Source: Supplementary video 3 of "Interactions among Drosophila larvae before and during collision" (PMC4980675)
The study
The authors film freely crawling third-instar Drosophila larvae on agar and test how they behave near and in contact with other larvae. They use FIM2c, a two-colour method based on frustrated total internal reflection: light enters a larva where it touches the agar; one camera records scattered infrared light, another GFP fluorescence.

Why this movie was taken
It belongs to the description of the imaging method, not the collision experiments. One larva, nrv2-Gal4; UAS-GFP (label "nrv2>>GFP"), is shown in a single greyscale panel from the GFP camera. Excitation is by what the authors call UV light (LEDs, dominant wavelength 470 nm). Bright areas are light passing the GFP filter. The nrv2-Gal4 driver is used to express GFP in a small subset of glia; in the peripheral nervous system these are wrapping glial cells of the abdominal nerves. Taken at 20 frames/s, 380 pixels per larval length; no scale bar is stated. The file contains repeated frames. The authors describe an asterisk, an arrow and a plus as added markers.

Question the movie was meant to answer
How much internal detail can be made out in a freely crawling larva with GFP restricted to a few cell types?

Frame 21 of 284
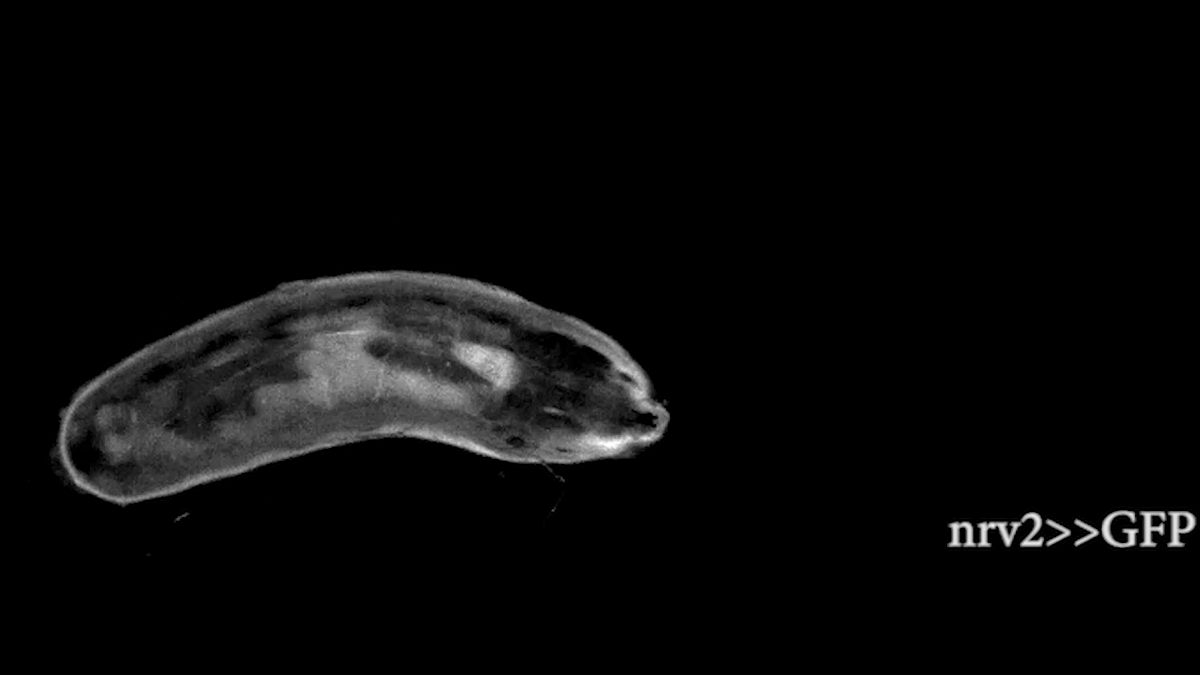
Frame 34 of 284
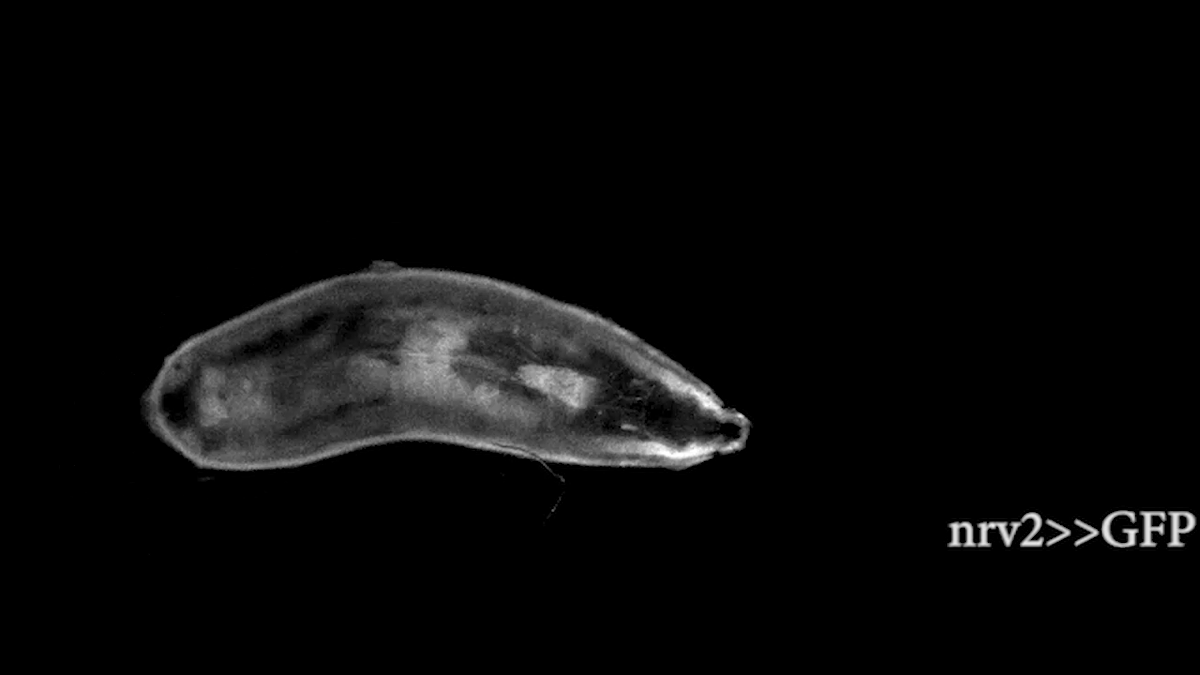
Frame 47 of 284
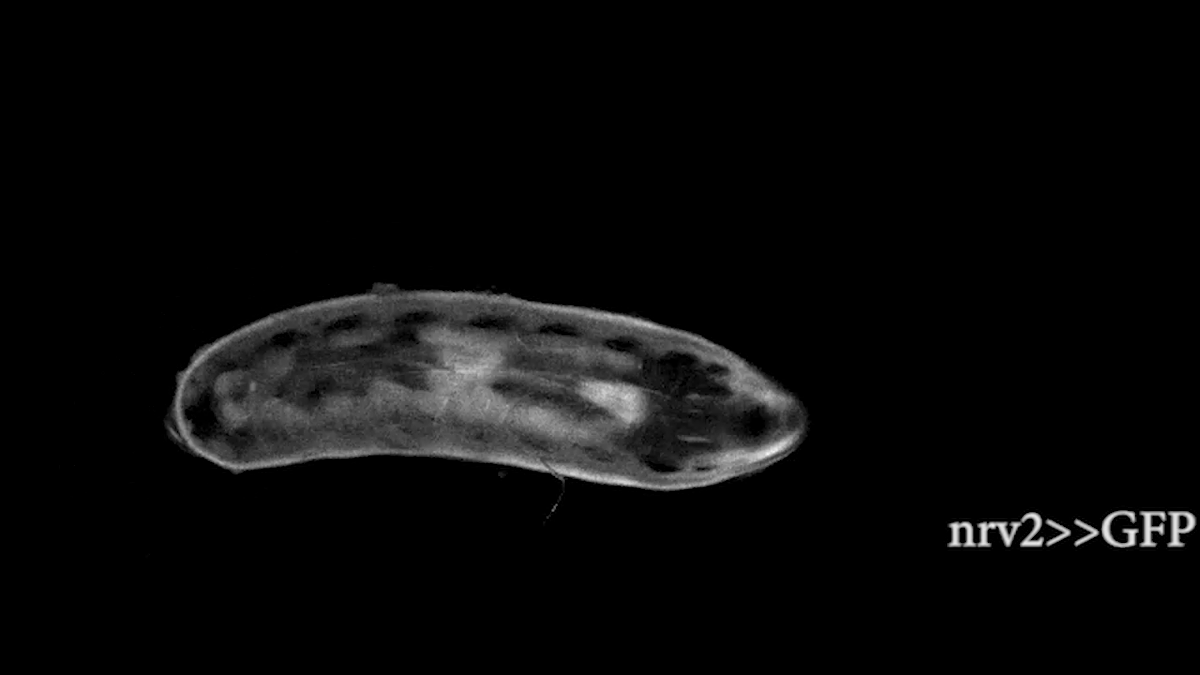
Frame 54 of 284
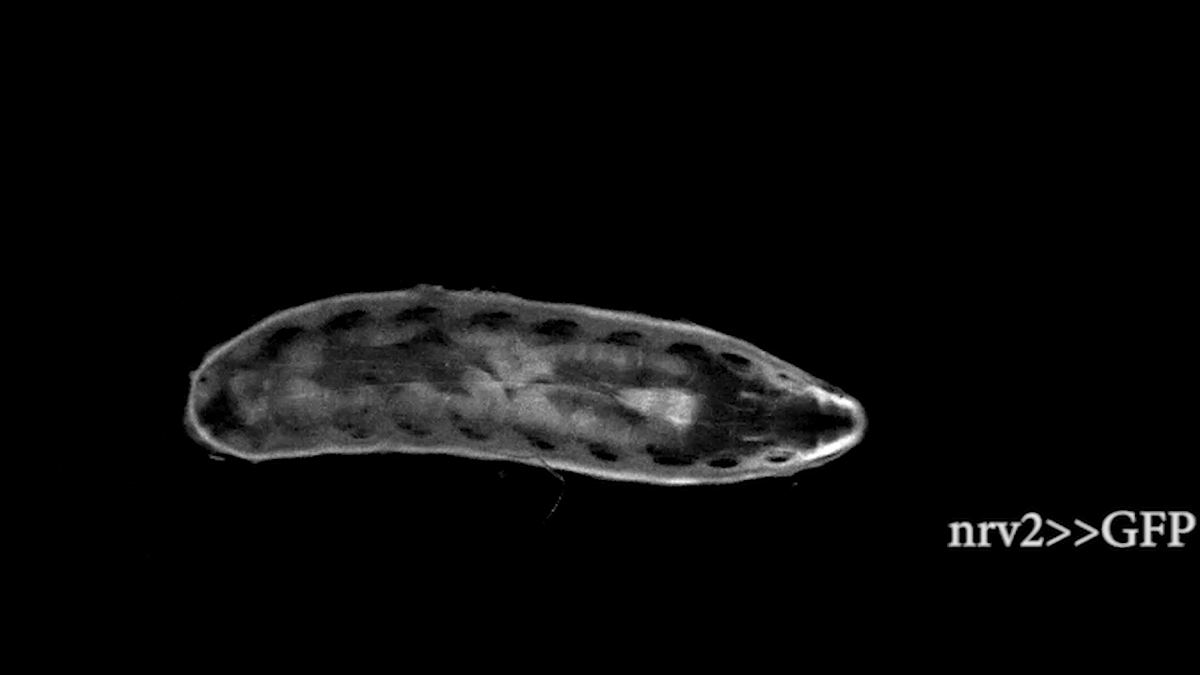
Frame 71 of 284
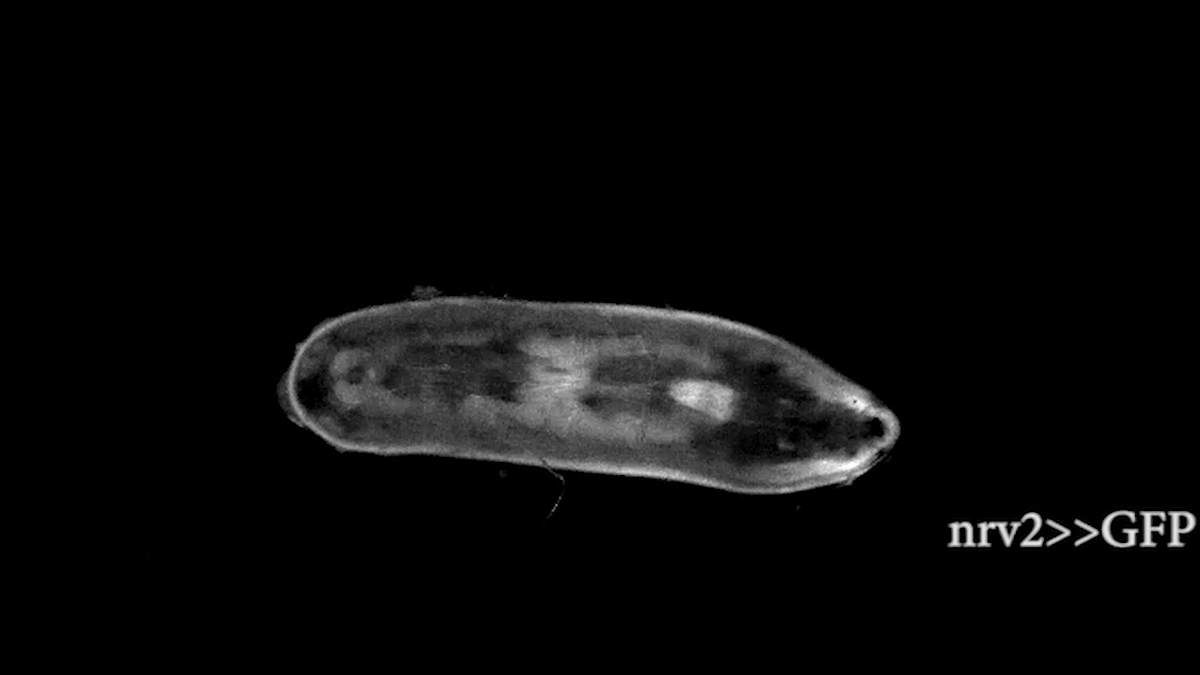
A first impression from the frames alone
The nerve cord shortens, blunts and recovers once per stride, in step with the arriving wave. Seen: the labelled wedge is long and tapered when the larva is extended (54, 81-186, 210, 273). It is visibly shorter with a blunt rear when the wave reaches the anterior body (17, 47, 71, 203-204, 262-267), by roughly a sixth to a fifth in the notes, and then recovers. Known: the cord is soft and attached to the body through many nerves. Inference: it is either compressed along its axis or pitched out of the imaging plane at every stride. If compression is real, central neurons and glia experience a cyclic strain in phase with the motor programme. The background, which describes an imaging method, does not mention this.

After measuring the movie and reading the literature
Crawling larva's nerve cord image shortens every stride
In one crawling fly larva the image of the nerve cord shortened abruptly in all five forward strides, just before the front of the body surged forward, and then lengthened again; whether the cord was really squeezed, or only tilted or seen through a moving body wall, cannot be settled from this single view from below.

A crawling Drosophila larva moves by a wave of contraction travelling from tail to head. Here glial GFP makes the ventral nerve cord visible from below as a bright wedge. The first reader saw it shorten and blunt once per stride, and suggested compression or pitch.

What cannot be done comes first: from one view from below, true strain cannot be separated from tilt or optical distortion. That needs three-dimensional positions of points in the cord. Cause is untested.

What is seen: in 5 of 5 forward strides of this one larva the cord's image shortens abruptly, with minima at frames 13, 43, 71, 203 and 266 of 54-60 px against 69-74 px at the following maxima, 18-25% shorter. Against the frames just before, the step is 8-17%. Shallower dips also occur (near 5, 18, 36 and 66), and a sixth body-length minimum, in a head turn, has none. Blur, motion smear and brightness do not produce 18-25%, while a synthetic 20% squeeze is detected. The rear edge is steep at the dips, so it is not defocused. Cord length follows body length with a lag of 1-2 frames (r = 0.82). No other movie opened shows the cord.

For compression: the front edge steps back 3-8 px in 5 of 5 dips before the cord surges forward; the cord axis converges in 5 of 5 and flanking tissue in about 4 of 5; the part in front of a bright rear band shortens in 5 of 5. Against it: the rear end itself moves back in 2 of 5; the flanks do not converge at frames 40-44; the rear part of the cord also shrinks in the second dip, so unevenness is weak evidence; the middle of the cord never widens; integrated light falls; the fifth dip is not brighter; and a dark transverse band crosses the cord just before the minimum where I enlarged it (41-42, 202). I give compression 0.5, pitch 0.25 and optics 0.22 as the main cause. Strain of neurons and glia is inference.

The source paper uses this larva to show that organs and nerves can be seen. Figure 2g, the text and the supplement's legend do not report cord length. The nearest paper I opened, PMC12214772, states that the larval brain rotates, bends and compresses during free crawling. What is left is the amplitude, abruptness and timing in one animal. I read passages only, and a relevant 2016 methods paper was not available.

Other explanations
A. Pitch out of plane: 20-25% needs about 37-41 degrees. FOR: integrated signal falls, width does not rise, rotation of the CNS in crawling is in print (PMC12214772). AGAINST: steeper rear edge, flanking image converging in about 4 of 5, and uneven shortening (weak). As main cause 0.25; as contributor likely.
B. Optical distortion or changing contact of the ventral body wall. FOR: dark band and stepped outline before the minimum, one-frame onset, backward step of the front, flanking image converging. AGAINST: the cord stays shorter for about 6-10 frames after the band has passed, and its length then follows body length. As main cause 0.22.
C. Defocus, motion blur, threshold or brightness as main cause: 0.03.
D. Freeze or splice effects: rejected, all five dips lie in moving frames.

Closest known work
Nearest: PMC12214772 (2025; opened by passages). In freely crawling larvae the brain 'rotates about all three axes, bends, and compresses', is deformed during crawling and body bending, and needs non-rigid registration; it is relatively still for most of the cycle. Same: crawling compresses and rotates the larval CNS. Left as new: a number for the apparent shortening of the cord, its abrupt onset, and its place in the stride; none was found in the passages read.
PMC10303936 (2023; opened by passages): crawling 'induces 3D rotations, translations, and deformations of the brain that are out of sync with the animal's external movement', citing Sun and Heckscher 2016.
Sun and Heckscher 2016 (JoVE 54892): not read; two PMC numbers I tried were not available and may not be the right ones. It may hold more direct data.
PMC6624193 and PMC9199175, opened by passages: no cord length found.

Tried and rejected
Defocus, motion blur, gain and threshold as main causes. First segmentation script gave no output, rewritten. The bright rear band as a fixed landmark: not trusted. Integrated intensity does not separate pitch from compression, because background and optics also change. Movie 2 as a repeat: no cord visible.

